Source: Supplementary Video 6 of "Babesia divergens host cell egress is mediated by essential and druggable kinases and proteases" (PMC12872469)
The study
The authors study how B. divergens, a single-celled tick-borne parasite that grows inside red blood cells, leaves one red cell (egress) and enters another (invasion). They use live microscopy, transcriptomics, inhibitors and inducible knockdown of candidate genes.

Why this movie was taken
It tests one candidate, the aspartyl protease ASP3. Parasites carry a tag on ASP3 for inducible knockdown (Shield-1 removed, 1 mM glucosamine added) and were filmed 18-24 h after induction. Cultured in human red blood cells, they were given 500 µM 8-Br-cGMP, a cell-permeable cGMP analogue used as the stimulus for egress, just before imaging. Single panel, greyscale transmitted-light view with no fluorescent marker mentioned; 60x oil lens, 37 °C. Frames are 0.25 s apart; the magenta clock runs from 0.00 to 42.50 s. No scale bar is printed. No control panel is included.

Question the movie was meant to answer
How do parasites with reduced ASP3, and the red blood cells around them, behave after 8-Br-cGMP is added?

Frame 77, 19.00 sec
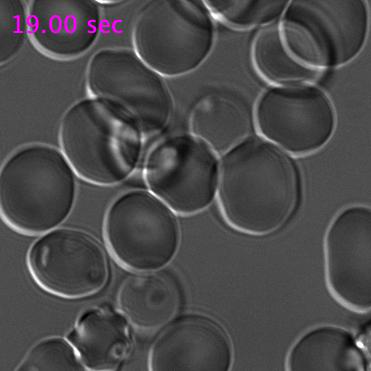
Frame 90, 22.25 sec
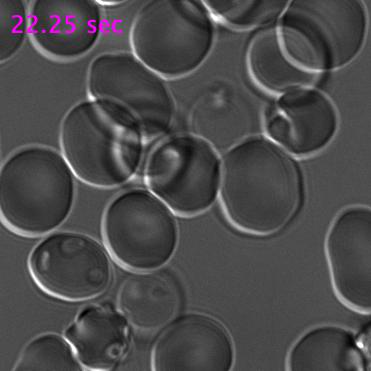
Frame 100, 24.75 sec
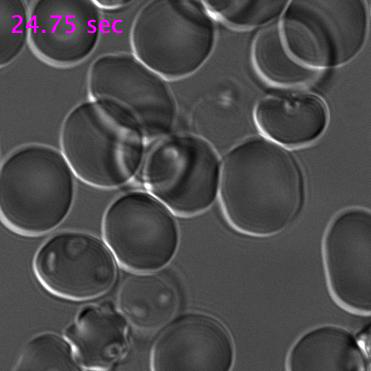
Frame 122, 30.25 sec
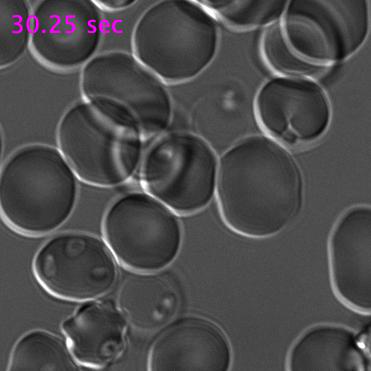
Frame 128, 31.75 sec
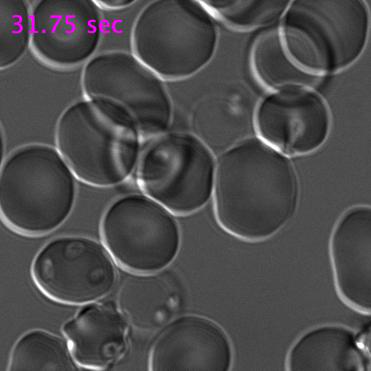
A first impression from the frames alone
Haemoglobin loss without parasite release: two motile daughters stay inside an emptied red cell for over 20 s. The frames show the sphere fading to a faint outline while two bodies inside persist, separate, come together around 28 s, and separate again from about 38 s with little movement of the outline. Neither crosses the rim. If motility, host permeabilisation and departure were one act, losing haemoglobin should be followed by exit. Here they come apart. One inference is that ASP3 substrates are needed to weaken the skeleton or make a parasite-sized opening, but not to make a haemoglobin-sized leak. Ordinary B. divergens cultures also leave parasites behind, so this may not be specific to the knockdown.

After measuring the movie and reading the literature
Two parasites stay inside an emptied red cell
With the parasite enzyme ASP3 reduced, one of two red cells that lost their contents in this movie kept both of its visible parasites inside for 26 seconds, a failure the authors already show and count; we cannot tell whether the two were swimming or only jostled by the fluid.

What this movie cannot do comes first. It has no uninduced control, membrane label, size-graded tracer or depth information, so neither ASP3 dependence nor the nature of the barrier is tested by it.

What is seen is simple. To leave, B. divergens makes the red cell leaky, so that it rounds up and fades, and then passes through what remains. Two hosts lyse here. In 1 of 2, the lower, both visible bodies stay within the faded outline from frame 66 to frame 171, 26 seconds. Rim contrast falls threefold; over the last 75 frames neither body goes beyond 25 pixels from the centre of a ghost about 30 pixels in radius. In the other host one parasite escapes at about frame 74 and runs over a neighbour while a sibling stays. So 3 of 4 followed parasites were retained: there is no absolute block.

'Motile' is undecided. The two bodies spread nearly as diffusing particles do (exponents 1.00 and 0.71), below the free-sphere estimate. Several measurements speak the other way: one body shows brief persistence, it may be too fast for a sphere close to walls, both move more than immobilised parasites, and the upper trapped sibling has an exponent of 1.28. Departing control parasites are far faster, 5-8 um/s.

The separation of leaking from leaving is already the paper's result. Fig. 4f shows what appears to be this cell, labelled as failed egress from a permeabilised cell; Fig. 4b counts escape at about 71% of 56 wild-type and 45% of 90 ASP3-knockdown parasites, P=0.0034. Stained cells after knockdown or with inhibitors show the same retention, and cytochalasin D gives lysis without exit. The reader's refutation test is partly answered: wild-type parasites are trapped too, but less often. Time trapped is not given, and the comparison is not with the uninduced line.

The population result supports fewer escapes with less ASP3. For this one cell, chance failure remains about 40% likely. The paper's model has ASP3 mature the microneme contents; whether motility, adhesion or the opening is lacking is inference. In Toxoplasma, ASP3 loss also leaves motile parasites trapped (PMC5595437), and untreated B. divergens leaves siblings behind (PMC6148197).

Verdict: real, and already in the source paper. Only motion statistics from one ghost are additional, and they do not decide anything.

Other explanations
1. Ordinary incomplete egress unrelated to ASP3 (about 40% for this one cell; 25% or less for the population). For: WT failures in Fig. 4b; one parasite stays at the rim in the control; siblings left behind in untreated cultures (PMC6148197). Against: the population difference. 
Rivals 2 and 3 are mechanisms, compatible with the main explanation. 
2. Trapped parasites lack productive motility or adhesion (about 25%). For: A and B near the diffusive range. Against: strong deformation before lysis; vigorous movement of the escaped sibling; A's faster motion than immobile parasites; slight persistence in the upper trapped sibling. 
3. Motile parasites behind a stronger barrier (about 30%). For: motile ASP3-depleted Toxoplasma trapped in host membranes; the measurements against passivity listed above. Against: no directed run or rim bulge seen after lysis; saponin plus calcium releases parasites without obvious tearing. 
4. Bodies lie above or below the ghost (about 5%). For: one focal plane, bodies change between dark and bright. Against: both came from within and remain inside the outline. Not excluded without 3D. 
5. Focus or display artefact (under 2%): neighbours stay sharp and both bodies are tracked for 75 frames.

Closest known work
PMC12872469 (source, opened): nearest; same cell and same conclusion that escape fails after permeabilisation. Left over here: only the displacement statistics of the trapped bodies. 
PMC5595437 (opened, passages): ASP3-depleted Toxoplasma, motile, trapped in spherical host membranes, most eventually escaping; likened to PLP1 loss. Same protease family and similar outcome; different host cell, possible vacuole membrane, and impaired host-membrane lysis. 
PMC6148197 (opened, passages): untreated B. divergens often leaves siblings within the host; no knockdown. 
PMC10002801 (abstract in search only): preprint of the source.

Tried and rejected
Interior brightness as a haemoglobin measure: first disc was centred too low; the corrected disc moves only from -9 (frame 35) to -4 grey levels against background, too weak to time the loss. Automatic rim fits failed, so the rim radius is by eye. First tracks of the upper trapped body and the control free parasite latched onto other objects; both were redone and checked on frames. Cytochalasin D and saponin bodies as passive references: they stay joined or attached and pixel size is assumed equal, so they bound neither reading firmly.

